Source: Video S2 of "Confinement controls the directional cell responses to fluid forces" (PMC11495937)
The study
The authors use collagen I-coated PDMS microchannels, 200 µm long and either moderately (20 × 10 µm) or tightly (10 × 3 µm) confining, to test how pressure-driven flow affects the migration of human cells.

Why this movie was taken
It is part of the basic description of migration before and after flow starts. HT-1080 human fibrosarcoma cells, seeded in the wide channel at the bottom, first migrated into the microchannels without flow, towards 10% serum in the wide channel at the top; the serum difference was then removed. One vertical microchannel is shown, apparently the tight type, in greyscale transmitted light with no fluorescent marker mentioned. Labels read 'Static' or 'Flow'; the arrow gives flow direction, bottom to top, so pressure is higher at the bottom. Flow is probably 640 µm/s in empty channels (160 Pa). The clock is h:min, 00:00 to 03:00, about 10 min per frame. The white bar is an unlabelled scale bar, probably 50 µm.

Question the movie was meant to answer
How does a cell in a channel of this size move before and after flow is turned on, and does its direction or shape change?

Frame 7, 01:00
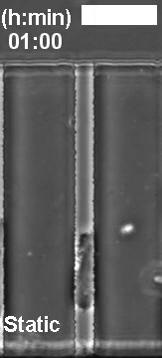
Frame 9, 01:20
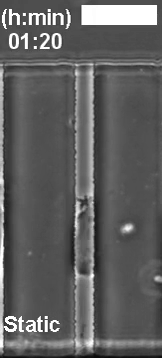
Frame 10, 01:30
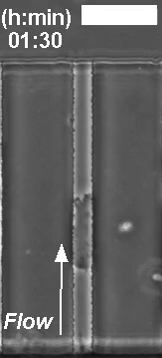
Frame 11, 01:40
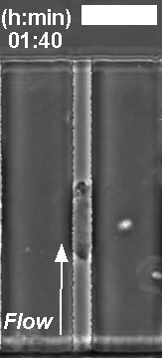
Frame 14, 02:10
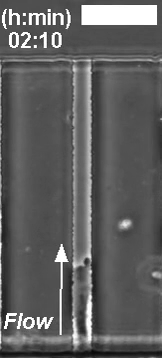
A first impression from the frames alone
The cell reverses by sending a waisted, wall-detached process out of its formerly blunt, wall-spanning rear. Seen: the rear is broad and blunt at 01:40. By 01:50 the same end has become a thin neck with smooth concave flanks and a wider tip, about 23 µm further upstream, while the old front has slipped only about 3 µm. By 02:00 the process nears the entrance and the cell exceeds 80 µm. Established knowledge: concave free margins between two anchored regions usually mean a structure under tension. Inference: the tip gripped the walls and pulled against a body still held downstream, so for one or two frames the cell had two competing ends. This differs from the static climb, when the cell kept about 50 µm length while both ends moved together. If both the tip and the body fill the lumen, fluid could be pocketed around the neck. If only the body does, the tip would probe fluid near full upstream pressure.

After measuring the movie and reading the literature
Reversing cell stretches a thin-necked arm upstream
After pressure is applied, this one cell turns round by pushing a thin-necked, wide-tipped arm out of its old rear before its old front lets go; the source paper already pictures this cell and measures the stretching in many others.

What was not tested comes first: nobody measured tension, grip or fluid around the neck, and a 10 min interval could hide a short slip. The movie holds one cell and one reversal.

A fibrosarcoma cell crawling up a 10 × 3 µm channel turns round within half an hour of pressure being applied from behind. The first reader noticed that its blunt old rear sends out a thin-necked, wide-tipped arm towards the high pressure while the old front stays put.

The pixels bear this out. Between 01:40 and 01:50 the tip advances 19-26 µm and the old front slips 2.0-2.7 µm; in the next interval the old front moves 17-19 µm. The order holds in all 12 measurement settings. Length rises from about 57 to 79 and then 83 µm, and the neck is about 3.3 µm wide. Projected area rises 13-18%, roughly. The arm is not all new growth: the full-width body gives up about 9 µm at that end. It is clear of the side walls; floor and roof cannot be judged. Drift does not explain it.

The order argues against a tail left by a sliding body. It fits a new front forming at the old rear and stretching the cell until the old front lets go. That two ends pull against each other is inference: narrow processes also occur during static entry, and concave flanks in the wider channel.

The source paper already has this. Fig 1D prints the same cell, waist included. Fig 3C shows a second, with actin along the wall-to-wall tip and at the old front. The text says reversal is initially marked by protrusions extending upstream, and Fig 2 plots the elongation across many cells. But the waist is seen in only 2 of 5 pictured reversing cells. Two of the others are poor tests, being shown too sparsely or driven by light. The third, a myosin-labelled cell, seems to pull in its old front first, so this may be one route among several.

The other movies cannot test repetition: one is moderate confinement, the other a simulation. Outside the paper, reversing neutrophil-like cells in channels stretch as old and new fronts pull in competing directions, explicitly called a tug-of-war.

What I did not find in print is the neck's concave geometry and where the pressure drop falls when a cell has two wall-filling ends. Flow stops in occupied tight channels, but nobody looked beside the neck. That is a modest follow-up, not a new finding.

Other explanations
1. Old front detaches first and the thin shape is left by material sliding upstream: about 5% here. The tip led in 12 of 12 settings. A brief slip inside the 10 min gap cannot be excluded, and the MYH9 cell appears to retract first.
2. Pressure-driven bleb or passive membrane tether: about 10%. Pressure pushes downstream, away from where the arm points, and the LifeAct cell has an actin-rich tip. Actin was not imaged in this cell.
3. Ordinary narrow protrusion or tapering not specific to reversal: about 30% as a partial account, compatible with the main one. A narrow process is seen during static entry (frames 2-3), and concave flanks occur in the moderate channel while a cell moves downstream under flow. Concavity alone therefore does not diagnose a tug-of-war.
4. Artefact (splice, focus, second cell): about 2%. The neck is continuous with the body, lasts two frames and is printed in Fig 1D.

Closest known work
PMC11495937 (source, opened): same cell, same step, population measurements. Does not discuss neck shape or tension.
Nearest outside it, PMC8595366 (opened in passages): optogenetic reversal of neutrophil-like HL60 cells in microfluidic channels, 78 reversing cells. The old rear becomes a front first, both edges pull in competing directions, length peaks at 45 s with constant area, and the authors call it a tug-of-war. Same order; differs in cell, stimulus and time scale; no waist in the passages read.
PMC9576788 (opened in passages): optogenetic reversal of cells in channels through RhoA, SWELL1, NHE1 and Cdc42; no two-ended stretch in the passages read.
PMC7153896 (opened in passages): MDA-MB-231 cells on microlanes become nearly round before repolarising; a different route.
PMC13308595 (opened in passages): hydrostatic pressure and migration sensitivity; no such shape in the passages read.
Left as new: only the concave neck's geometry and where pressure falls around it, both untested.

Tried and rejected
Drift or splice as the cause: registration is stable across frames 11-13. Automatic edge call in frame 10 (98 µm) was wrong because contrast changes at flow onset; gain correction gives 57 µm, or 51-58 µm over 12 settings. Lengths in frames 1-5 and 14-18 were not used because the cell touches the entrance. The longest wall-spanning row was unusable as a body limit in frames 12-13 because the tip also spans the channel; walking down from mid-body fixed this. A general claim that reversing cells form this waist was dropped: 2 of 5 pictured, with one counterexample.

